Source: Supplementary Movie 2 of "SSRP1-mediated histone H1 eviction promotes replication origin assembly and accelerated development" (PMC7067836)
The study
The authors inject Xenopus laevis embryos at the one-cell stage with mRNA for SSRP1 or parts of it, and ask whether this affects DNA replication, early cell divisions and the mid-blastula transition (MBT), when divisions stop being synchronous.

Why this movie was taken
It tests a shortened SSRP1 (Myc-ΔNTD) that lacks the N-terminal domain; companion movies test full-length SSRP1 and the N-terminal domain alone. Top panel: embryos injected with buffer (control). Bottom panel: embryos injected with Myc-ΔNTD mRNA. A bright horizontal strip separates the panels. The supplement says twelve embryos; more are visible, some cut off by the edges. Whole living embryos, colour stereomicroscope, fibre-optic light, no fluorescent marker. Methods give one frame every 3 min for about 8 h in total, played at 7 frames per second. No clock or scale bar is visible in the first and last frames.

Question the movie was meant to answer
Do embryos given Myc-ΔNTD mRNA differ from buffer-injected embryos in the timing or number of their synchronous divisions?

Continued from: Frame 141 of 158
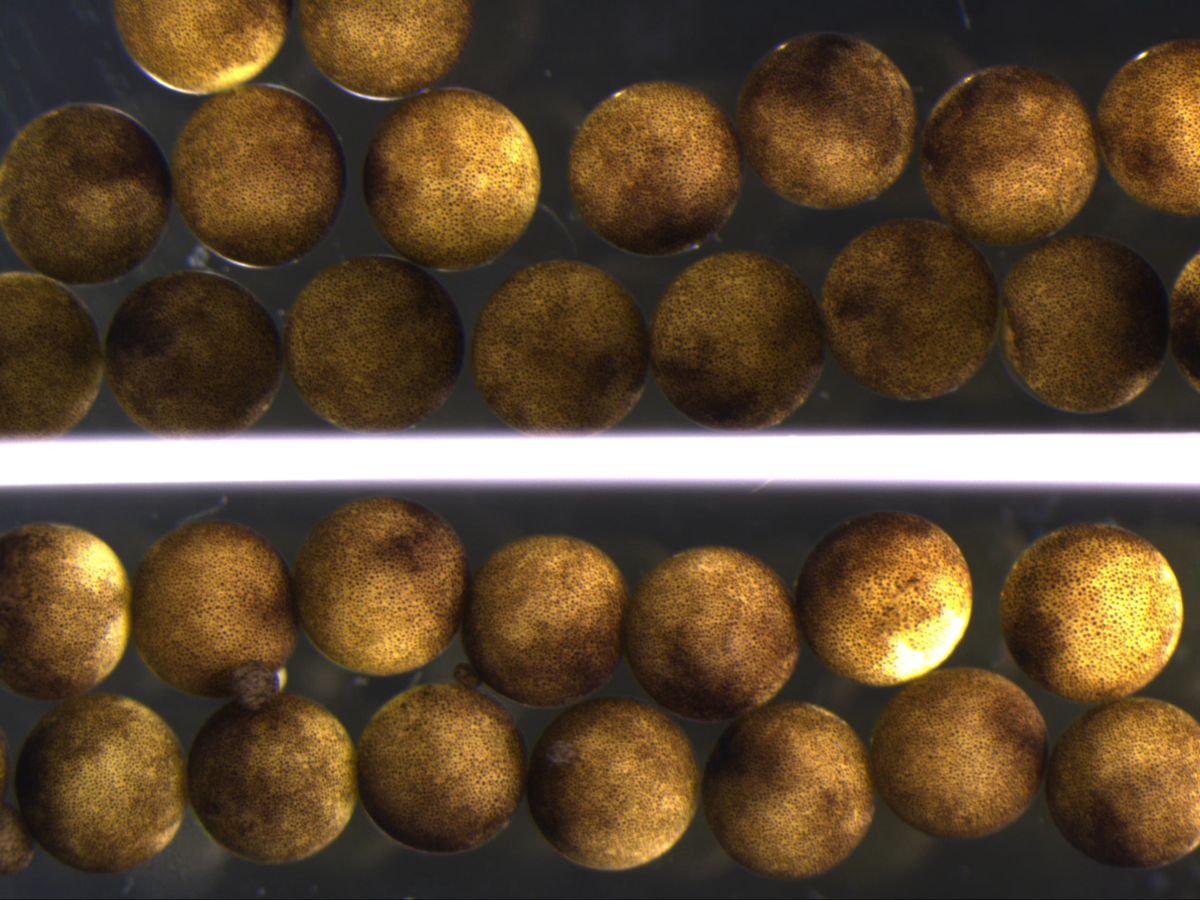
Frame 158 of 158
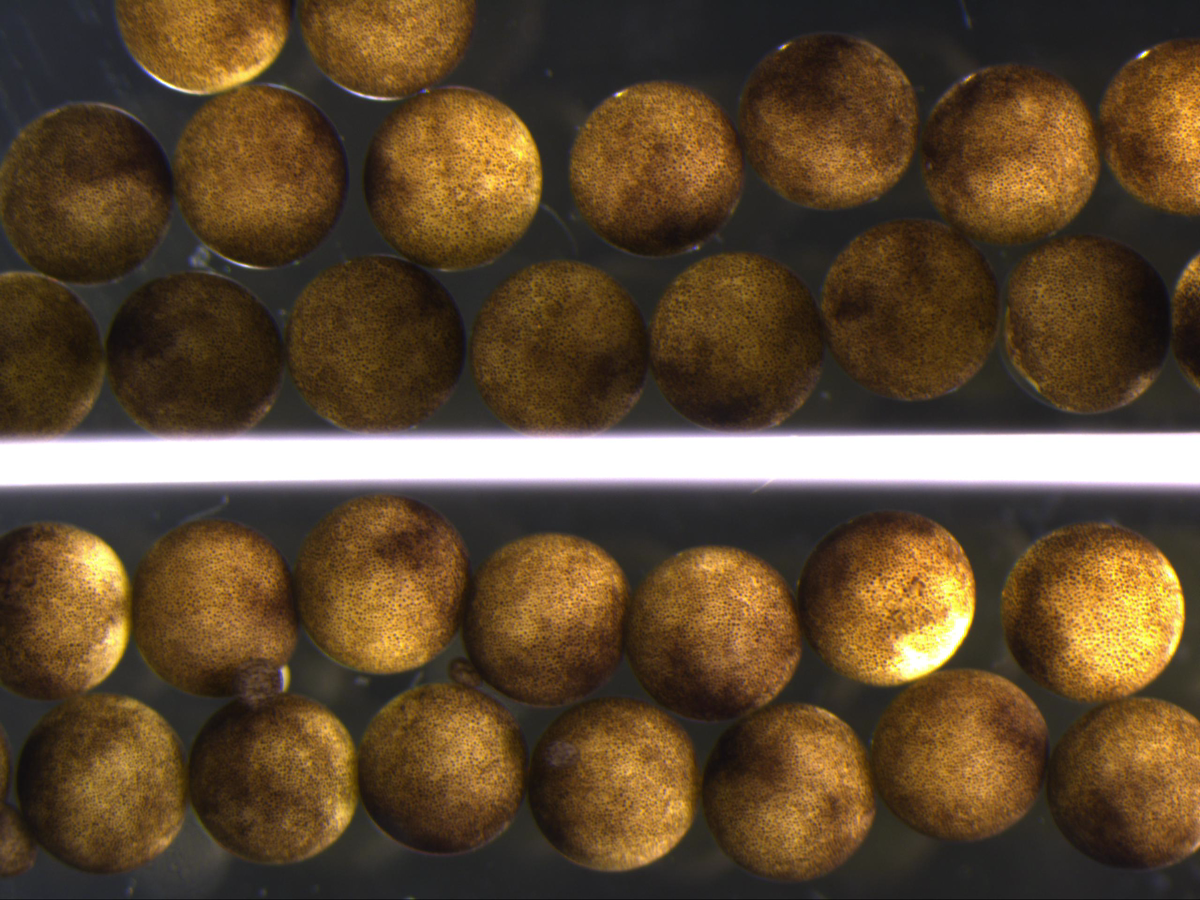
Both groups remain in slow, post-MBT division, and surface cells barely change over the last 50 minutes or so. Average cell spacing stays the same within measurement, so at most part of a round is added, although pigment contrast is now so weak that small changes could be missed. No wave of rounding crosses the embryos. The two coarse Myc-ΔNTD embryos at the end of their row are now close to the rest, so they were delayed rather than arrested. The treated embryo's bleb persists. The control's dent reopens and lengthens along its margin as a groove lined with pale tissue; this could be a local defect reopening or an early blastopore, and the side-on view cannot decide. No other embryo in either group shows a clear blastopore.

Over the whole movie, Myc-ΔNTD embryos keep close to the controls. Both groups cycle about every 25 minutes before the MBT, a lag of about 4 minutes at the fourth cleavage does not grow, and both lose their waves at about 5.4 hours. SSRP1 lacking its N-terminal domain therefore has no obvious effect on division timing here. That domain may be needed for activity, but low expression or misfolding could also explain this, so protein levels and the companion movies are needed. Late synchrony and exact late cycle number cannot be resolved from surface views.

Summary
Maternal stores drive cleavage without growth, so each *Xenopus* egg is divided into ever smaller cells while its DNA-to-cytoplasm ratio rises. At 3 min per frame, both groups start at about four cells, reach about sixteen by 1 h and are finishing the seventh cleavage, 64 to 128 cells, by 2 h (frame 41). Blastomeres bulge apart and flatten about every 25 min, probably as cortical tension follows the Cdk1 clock. By 4 h (frame 81) the animal surface is a fine mosaic, with probably one to a few thousand cells per embryo. After the twelfth cleavage (about 4.2 h, frame 84) the waves come about 30 and then 40 min apart, and after a weak fourteenth wave (about 5.3 h, frame 107) they fade, as expected at the MBT. Titration of limiting replication factors, reinforced by Chk1-driven loss of Drf1, is the known explanation (PMC5505860) but is not visible here. Slow division continues to about 7 h, with little measurable change from then to 7 h 50 min (frame 158), and without clear gastrulation. Myc-ΔNTD embryos follow the same course.

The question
Myc-ΔNTD embryos show no clear difference from controls in division timing or number. Between the fourth and eleventh cleavages both groups average about 25 min per cycle. The treated group is about 4 min late at the fourth cleavage, about 1 to 2 min late at the ninth to eleventh, and both pass the fourteenth wave and lose their waves within one frame of each other. Average surface cell spacing matches from frame 81 on. One treated embryo at the row's end falls progressively behind, to about 20 min, but some controls also trail, so this looks individual rather than typical. The movie therefore answers most of the question: it argues against arrest, a large timing change or an extra synchronous round. A late difference could still be missed, because late cells are tiny, single divisions cannot be followed and inner cells are hidden. In the companion movies, injected and control embryos also cycle at similar rates by this surface measure (27.7 and 27.3 min for full-length SSRP1, 33.0 and 32.3 min for the N-terminal domain), so surface timing alone may not reveal what distinguishes the proteins. Protein expression is not shown, so the absence of effect cannot by itself be assigned to the missing domain.

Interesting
First, embryos in both groups that can be measured widen by roughly 2–7% between frames 1 and 158. Blastocoel filling or flattening under gravity could explain this. I am fairly sure of the widening, but not its cause; side-view or volumetric imaging, with ion-transport inhibitors, would separate them.

Second, at least three treated embryos, and one cut off by the edge, carry protruding masses by frame 121, the earliest visible by about frame 50. No control has such a mass, although one has pale tissue in a marginal dent that opens, closes and reopens. Leakage at injection sites, or extrusion of damaged cells, is likelier than a specific protein effect. Confidence is low with so few embryos; blinded scoring with an inert-mRNA control and viability dyes would test it.

Third, pigment changes from broad dark cell faces to small central dots with pale surroundings by frame 121 in both groups. Granules may gather near centrosomes or nuclei, or new membrane may dilute them at cell edges. The pattern is clear, but its mechanism is a guess; membrane and microtubule labels, plus nocodazole, could distinguish these.

